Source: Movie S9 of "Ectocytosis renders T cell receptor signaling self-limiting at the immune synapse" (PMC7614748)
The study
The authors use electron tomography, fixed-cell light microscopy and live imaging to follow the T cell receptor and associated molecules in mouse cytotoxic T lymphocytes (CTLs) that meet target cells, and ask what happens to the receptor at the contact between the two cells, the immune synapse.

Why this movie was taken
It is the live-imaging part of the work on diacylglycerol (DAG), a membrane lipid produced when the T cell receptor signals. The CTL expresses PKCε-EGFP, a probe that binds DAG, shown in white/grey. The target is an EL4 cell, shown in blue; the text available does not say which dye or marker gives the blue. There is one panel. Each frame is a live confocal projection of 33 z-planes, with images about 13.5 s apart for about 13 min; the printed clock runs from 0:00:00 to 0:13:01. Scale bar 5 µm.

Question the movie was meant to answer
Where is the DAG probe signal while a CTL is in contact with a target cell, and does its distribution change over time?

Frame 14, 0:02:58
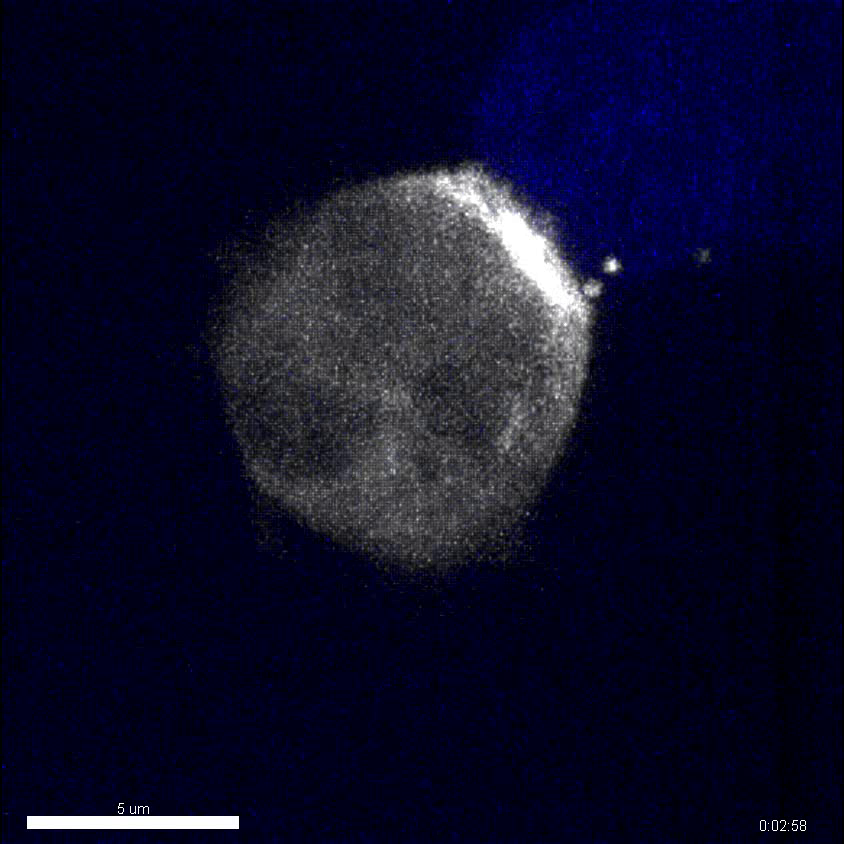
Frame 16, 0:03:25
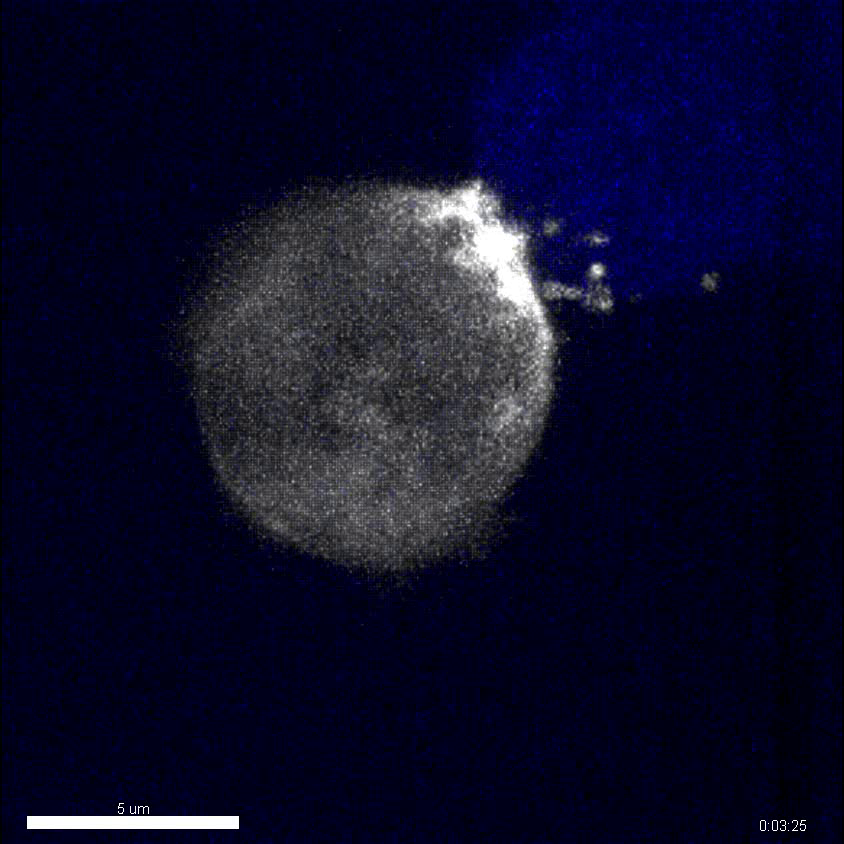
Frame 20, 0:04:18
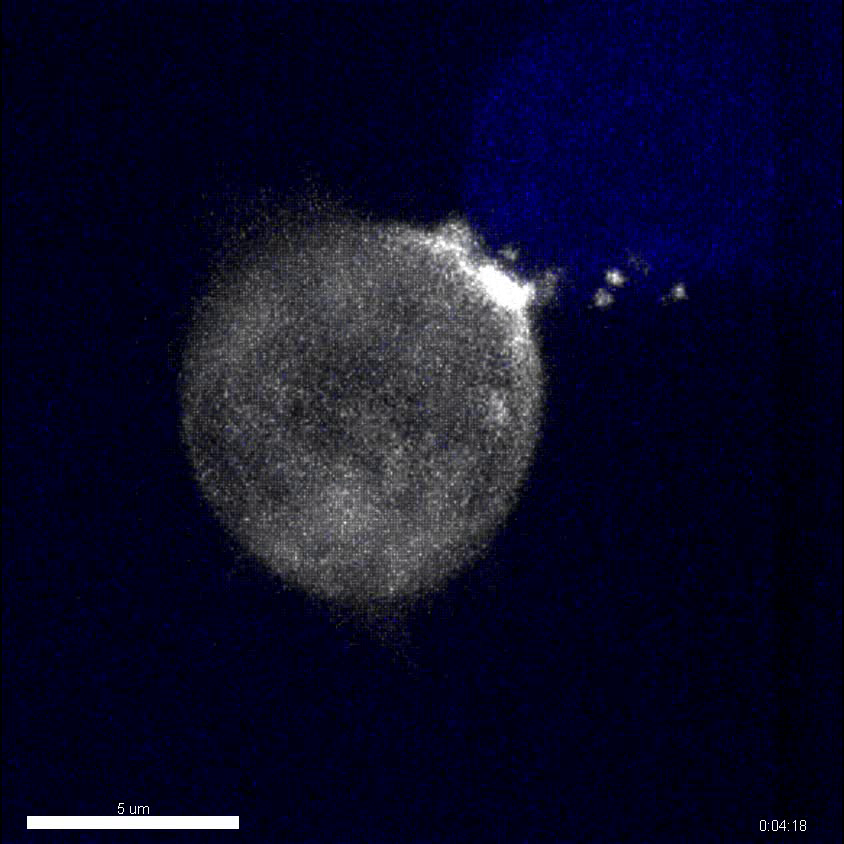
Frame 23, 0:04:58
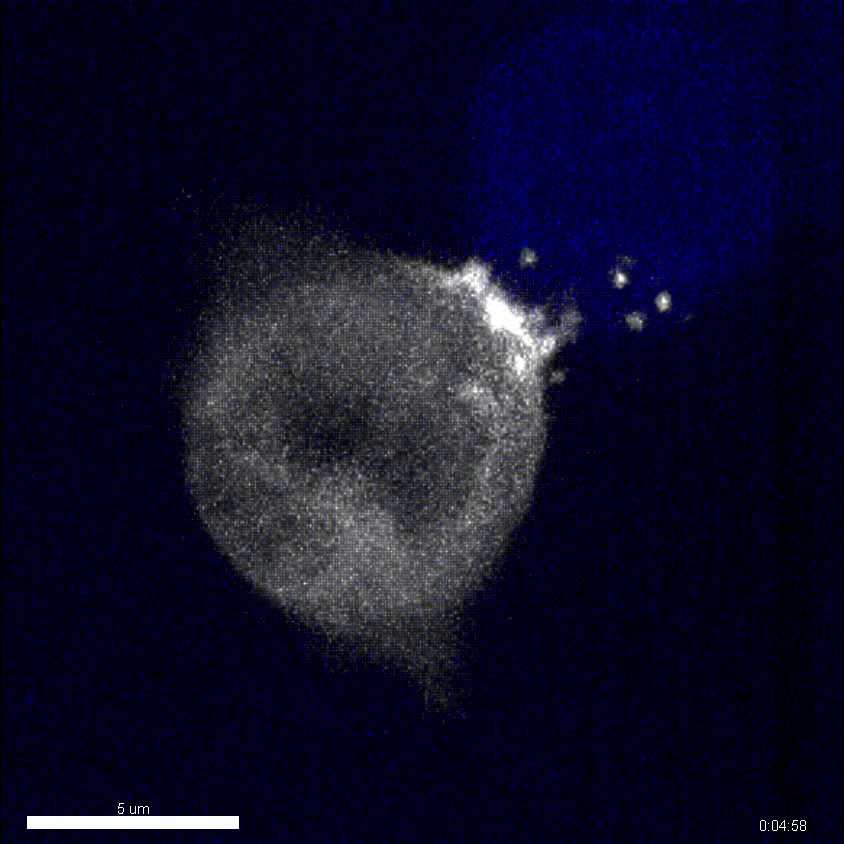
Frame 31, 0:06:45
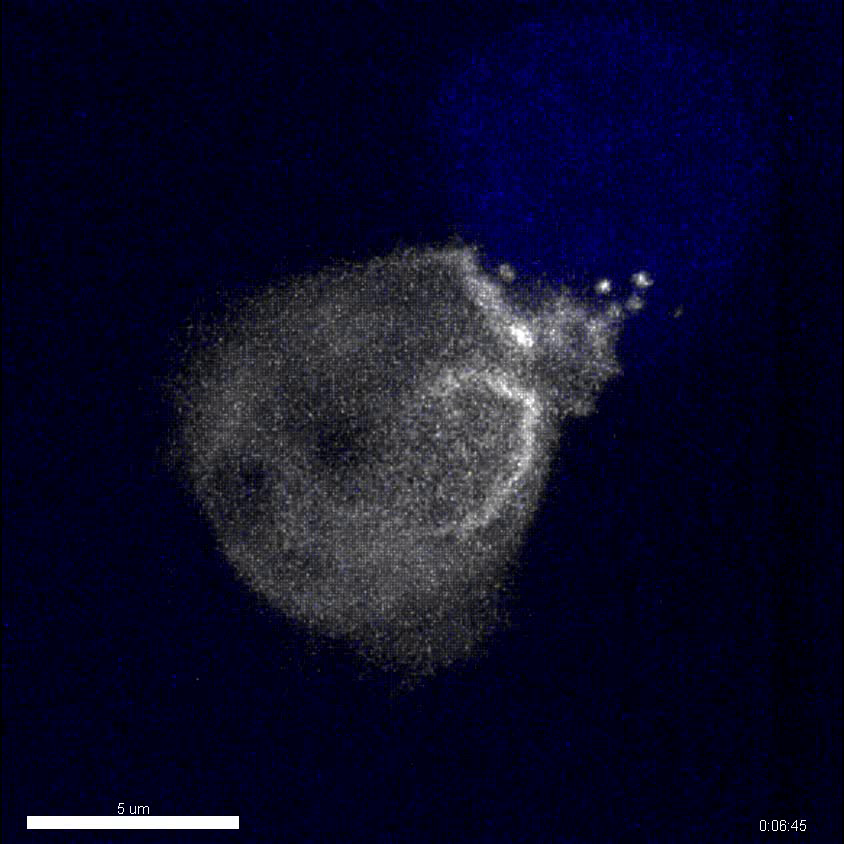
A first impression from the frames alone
The CTL sheds DAG-probe-bearing membrane from its synapse, and the particles end up at the target. Seen: a contact corner pushes out and withdraws, and a PKCε-EGFP particle remains by 2:15. More appear from 3:12, and a beaded strand at 3:25 breaks up by 4:05. Particles then sit at the target margin to 13:01. Known: helper T cells shed receptor-bearing synaptic ectosomes (PMC6748831), and the authors describe these particles as ectosomes. Inference: material from the signalling membrane is passed to the target, so receptor or DAG-bearing membrane could be lost outward rather than by endocytosis. No vesicle is seen leaving the synapse inward. The beaded strand suggests that some particles come from broken retraction tethers rather than from budding on a smooth face. The particles look too dim to account for the whole DAG loss.

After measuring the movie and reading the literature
Killer T cell leaves signalling-lipid specks on target
In one filmed cell pair, a killer T cell touching its target left behind small specks carrying a probe for the signalling lipid DAG, and the specks stayed over the target, as the authors' own movie legend already says.

A cytotoxic T cell that finds its target makes the lipid DAG where its receptors signal. In this single filmed pair the DAG probe lights up the contact, and specks break away and stay over the target. The first reader saw that correctly. A particle leaves the contact corner at frames 11-13 and more appear from frame 15. Detached spots rise from 1 to 7 and 4-5 remain in late frames. They are far above background and near the resolution limit in size.

Three tests did not help the claim. The particle cloud does not follow the target's movement better than it follows no movement at all (25 steps), so being bound to the target is not shown. The movie without a target has no specks in 59 frames, but at its image quality the same detector finds this movie's own specks in only 11 of 59 frames. Uptake and receptor content have no label here.

Details need changing. Shedding was already under way: frame 1 shows one particle on the target side and a bud on the edge. The beaded strand is real signal, but its beads are about as close as spots are wide, and separate spots fit all 5 patches tested. A breaking tether is possible, untested. The statement that nothing moves inward is unsafe: a bright spot lies inside the projected cell outline in frames 2-10, at unknown depth.

Specks do not explain the fading contact. Signal there falls about 93% by frame 27. Everything off the cell, counted generously, is 10-16% of that loss, and the contact later recovers to about 87%. Signal elsewhere in the cell moves the opposite way, although cell spreading and bleaching also contribute. Seen: reversible redistribution. Inferred: DAG turnover with probe return to the cytosol. The group had already reported short-lived DAG at this synapse (PMC6162341).

The main finding is not new. This movie's legend says ectosomes form from the synapse and are transferred to the target; Fig. 5B-D shows and counts them; Figs 2-4 and S5 show receptor-bearing vesicles shed, touching and entering targets. Receptor puncta left on targets were noted in 2015 (PMC4448150), and broken protrusions are a known source of particles in other T cells (PMC6128830). What remains is whether some CTL specks come from broken strands. A fast single-plane recording with a membrane dye would decide it.

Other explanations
1. Some particles are pieces of broken strands or microvilli rather than buds from a smooth face: 30%, untested. For: linked signal in two episodes (frames 15-18, 26-28) while the cells part, and a known route (PMC6128830); Fig. 2C of the source itself shows receptor in 'protrusions and buds'. Against: separate spots fit too, and the frame 11-13 particle leaves with no visible strand.
2. Pre-existing debris or target-derived: under 5% for new particles. Origin of the frame 1 particle was not filmed.
3. Motion during the 33-plane stack or ruffle tips cut by z: under 5% for lasting spots; likely contributes to streaks in frames 15-17.
4. Particles lie near the target without being bound to it: 15%. The co-movement test gives no support for binding, though the particles stay near the target margin.
5. Shedding is the main cause of DAG-probe loss: about 5%. For receptor, cannot tell.
6. Internal vesicles move inward in this cell: cannot tell (frames 2-10 spot).

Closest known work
Nearest: PMC7614748 (opened), same finding and same movie.
PMC4448150 (opened): CTL, 2015, CD3ζ puncta transferred to the target at detachment; receptor rather than DAG probe.
PMC6162341 (opened): DAG at the CTL synapse with EL4-blue is transient, undetectable by 4:24 in the example; PKCγ-C1 probe, no shedding in passages read.
PMC6128830 (opened): T cell bridges and microvilli break into particles left on antigen-presenting cells; CD4 cells, no DAG.
PMC10205730 (opened): receptor loss by microvillus breakage.
PMC6748831 (opened): helper T cell synaptic ectosomes on lipid bilayers.
Left as new: only the suggestion, in one cell, that some DAG-bearing CTL particles pass through a strand-like stage, and a rough budget showing they are a small share of the probe loss.

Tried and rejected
Co-movement, two ways: single tracks with identity switches (r -0.15 to 0.27 with target) and rigid cloud shift (25 steps, no better than zero motion); both fail to support attachment. S8 as negative control: 0 of 59 frames, but power only 11 of 59. Distance to the blue mask in late frames: mask grows when a second blue cell enters. First detector run with a wrong scale bar, replaced by a check. Duplicate check: S8 differs from S9. My first budget figure (under 9%) covers detached spots only; the upper bound is 10-16%. Total probe is not constant (about 22% drop), so no strict conservation claim.

